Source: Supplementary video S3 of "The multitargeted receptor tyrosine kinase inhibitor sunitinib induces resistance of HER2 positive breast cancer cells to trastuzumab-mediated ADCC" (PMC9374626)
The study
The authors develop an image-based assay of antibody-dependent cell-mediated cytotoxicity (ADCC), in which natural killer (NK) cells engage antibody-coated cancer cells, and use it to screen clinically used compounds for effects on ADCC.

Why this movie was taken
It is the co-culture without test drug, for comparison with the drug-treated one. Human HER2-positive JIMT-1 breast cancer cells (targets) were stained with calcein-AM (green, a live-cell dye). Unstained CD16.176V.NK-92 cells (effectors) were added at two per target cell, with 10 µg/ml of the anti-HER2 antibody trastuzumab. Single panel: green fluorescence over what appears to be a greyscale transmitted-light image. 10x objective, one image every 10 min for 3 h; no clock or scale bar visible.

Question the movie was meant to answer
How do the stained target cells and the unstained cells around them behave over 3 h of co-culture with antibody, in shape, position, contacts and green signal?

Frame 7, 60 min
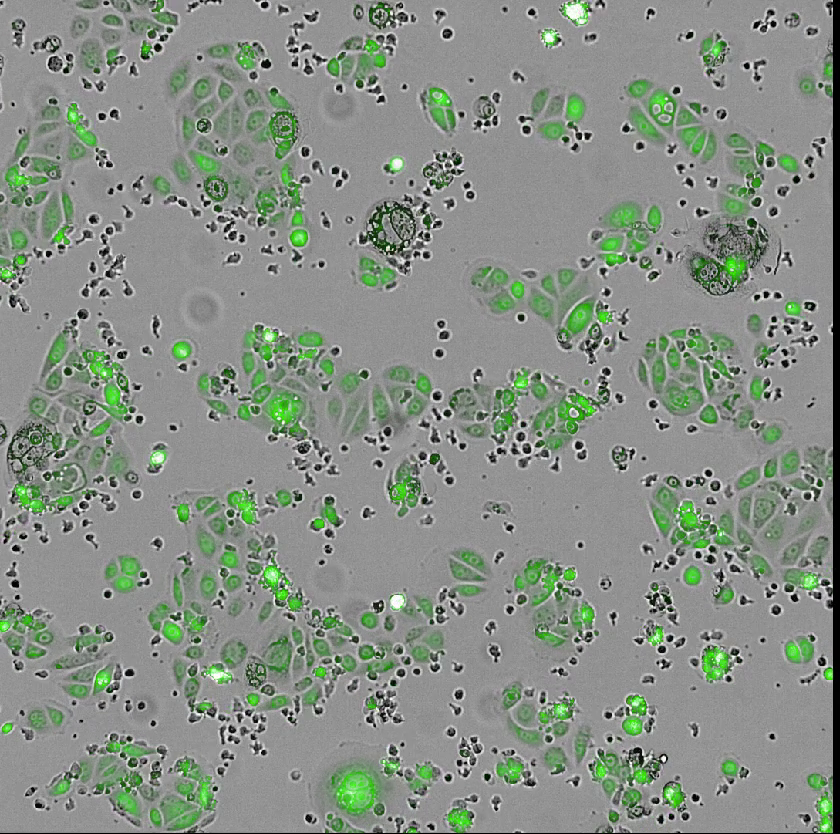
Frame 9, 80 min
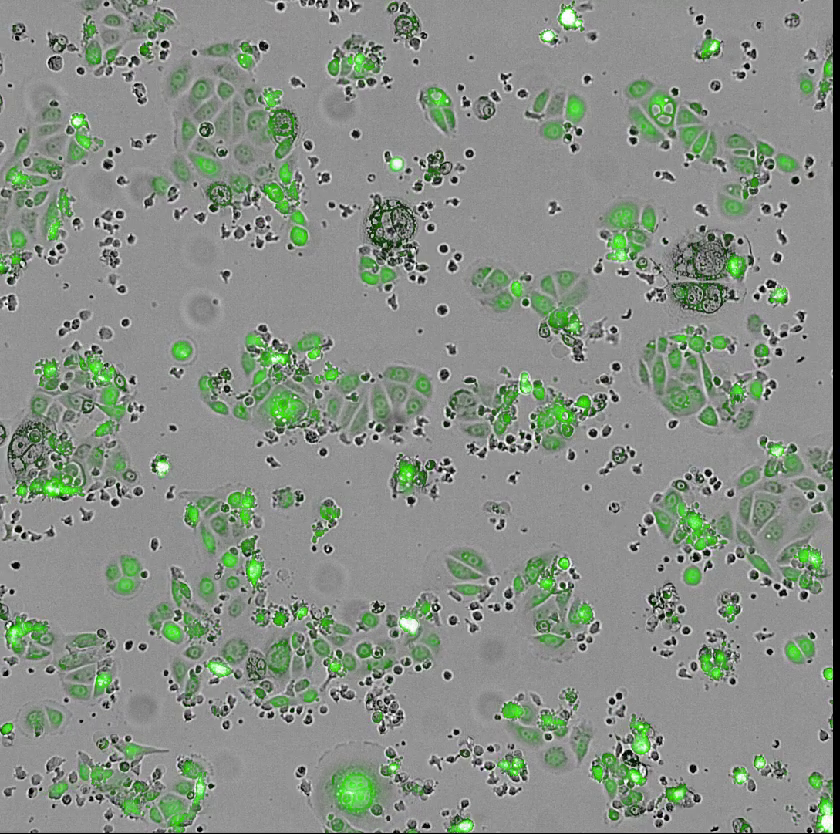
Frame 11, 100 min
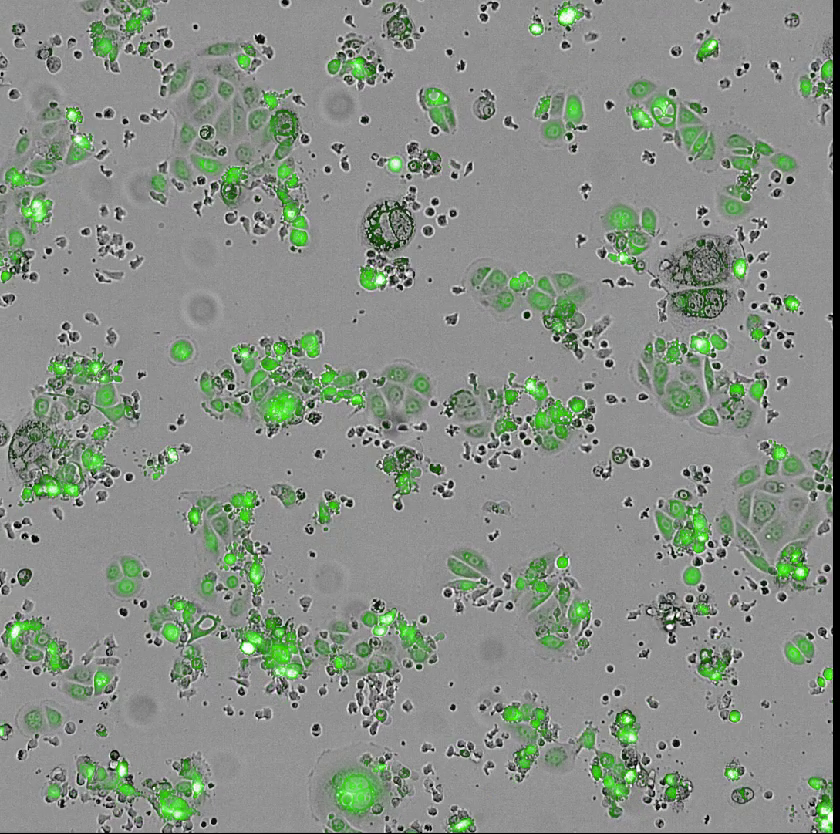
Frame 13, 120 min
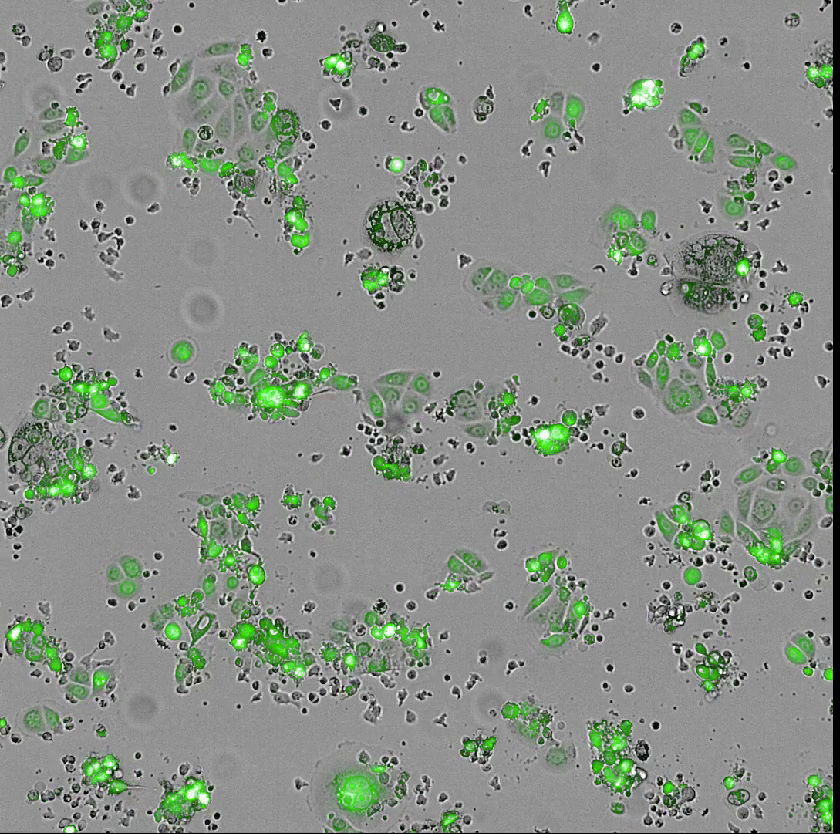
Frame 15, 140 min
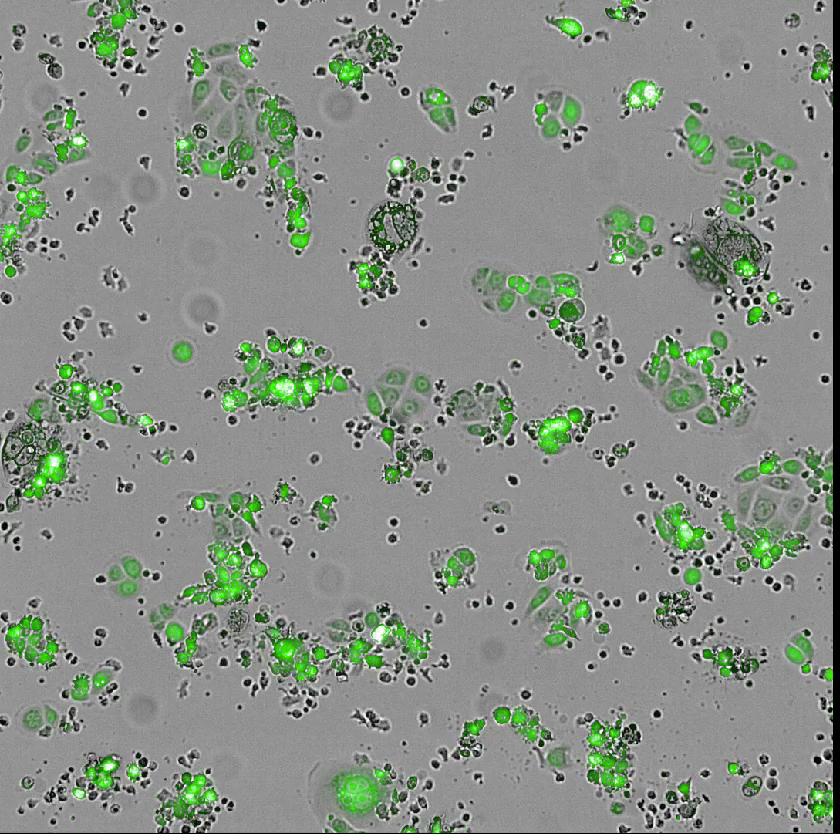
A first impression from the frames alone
A section of an island collapses almost together instead of cell by cell. Seen: single marginal cells contract from 30 to 80 min. Then several joined, mostly flat JIMT-1 cells become one dye-bright lobed knot within one 10 min interval (90 to 100 min), opening gaps on both sides. Known: NK hits are delivered to individual targets, and epithelial neighbours are coupled by junctions and tension. Inference: collapse may pass between targets, through mechanical pulling, gap-junction or calcium signalling, or soluble factors, so some cells could be lost without their own lethal hit. The alternative is many independent hits maturing together, since effectors overlie parts of this section.

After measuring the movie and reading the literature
Part of a cancer-cell island balls up together
In one place in one movie of antibody-guided killer cells attacking breast cancer cells, about nine still-flat neighbouring cells and a few already rounded ones pulled into one bright ball within ten minutes, perhaps because a loosened piece of sheet recoiled; the cause, and whether any cell was lost without being hit, are untested.

The event is real, but it is one event, and its cause is untested. Deciding it needs faster imaging, labelled NK cells and a death or granzyme reporter, none of which this movie offers.

Antibody-coated breast cancer cells grow here as flat islands that NK cells attack mainly from the edges. From 40 to 90 min one section of an island keeps a nearly constant footprint. In the next ten minutes about nine flat or joined cells, with some already rounded ones, become one bright knot. Footprint drops from 5033 to 3940 px and bright area triples. No drift or repeated frame explains it, and it is the largest of 76 losses in the movie.

The best clue to its nature is mechanical. A bright, already rounded cell, the only marker tracked, stayed within about 10 px for 30 min and then moved 34 px towards the knot. Neighbours on the left and top had already been lost. I therefore favour recoil of a cohesive, partly freed piece of sheet. Tension, junctions and adhesion are inferred.

Several results go against a clean reading. The largest synchronous cluster did not reliably exceed chance, although the test also missed the visible knot. Cells on the left and part of the right footprint changed in the same interval. Of the eight largest losses viewed, only this one shows many flat cells going together; most others move already rounded cells. A giant cell can retract alone within one interval, so hits maturing together remain possible.

The claim that some cells were lost without their own hit rests on 2 of about 9 cells, with no NK seen on the body from 30 to 90 min. NK-like cells lay beside the left one and crossed the margin of the large one at other times. Calcein stays in the knot for at least 30 min, so this is retraction, not proven death. Signals between targets have no support here.

The sunitinib movie shows nothing comparable (largest loss 344 px), but the drug both restrains NK cells and strengthens target adhesion, so it does not separate mechanisms.

The source paper does not describe the event in the text and figures opened, and reports that adherent and non-adherent JIMT-1 cells were equally sensitive. Abrupt retraction of epithelial islands is known as active dewetting (PMC8514103), and fast retraction of single targets under NK attack is known (PMC8323222). What remains new is a single joint recoil during ADCC. Inference: adherent-cell counts and impedance could register such recoil as killing.

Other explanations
1. Independent NK hits maturing within the same 10 min (about 0.3). For: NK contact on several of the nine cells; a giant cell retracts alone in one interval (361,783); largest-cluster tests compatible with chance; cells to the left changed in the same interval. Against: inward transport of an already rounded cell, and 2 of about 9 cells without sampled NK on the body. A mixture of hits and recoil is plausible.
2. Calcium, gap-junction or soluble signal between targets (about 0.07). For: near-simultaneity. Against: no reporter, and motion is directed to one point. Not testable here.
3. Pulling or crowding by NK cells (about 0.06). For: NK cells line the margin. Against: several stay behind on bare ground.
4. Artefact (about 0.02). Against: a check and the stable islands in a check.

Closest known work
Nearest: PMC8514103 (passages opened). Oncogenic RAS makes MCF10A islands retract abruptly from 2D to a 3D aggregate (active dewetting), through lower matrix adhesion and higher tension, blocked by ROCK or myosin II inhibition. Same: a cohesive epithelial sheet retracts into a clump. Differs: oncogene-driven over a day, no immune cells, whole patterned islands. Left as new: a 10 min event in part of an island during ADCC, seen once.
PMC8323222 (passages opened): MCF7 lamellipodia retract and F-actin depolymerises within minutes of NK synapse formation; single cells.
PMC8410835 (passages opened): sublethal CTL hits add up in individual tumour cells; supports rival 1.
PMC6769613 (abstract only): connexin 43 at lymphocyte-target synapses, not spread between targets.
PMC7810754 (abstract only): neighbour actin forces in apoptotic extrusion.
Ten searches of open titles and abstracts found no joint recoil of target cells during ADCC.

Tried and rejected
- Patch tracking by green NCC: quiet in the sunitinib movie (0-2% low), but triggered here by passing NK cells and debris; clusters fragmented and largest-cluster significance unstable.
- Segment-wise largest-change test: pair excess, no excess in largest cluster; missed the visible knot and split some cells, so neither result counts as evidence.
- Automated NK distance: dark target pigment scores as NK.
- Dye loss as death readout: green was concentrated and display-scaled; the late fall at 140 min is confounded by a lobe leaving the box.
- My earlier statement that joint recoils recur in this movie: narrowed, as most of the other large losses moved already rounded cells.
- Gap-junction, calcium and soluble-factor readings: not testable.

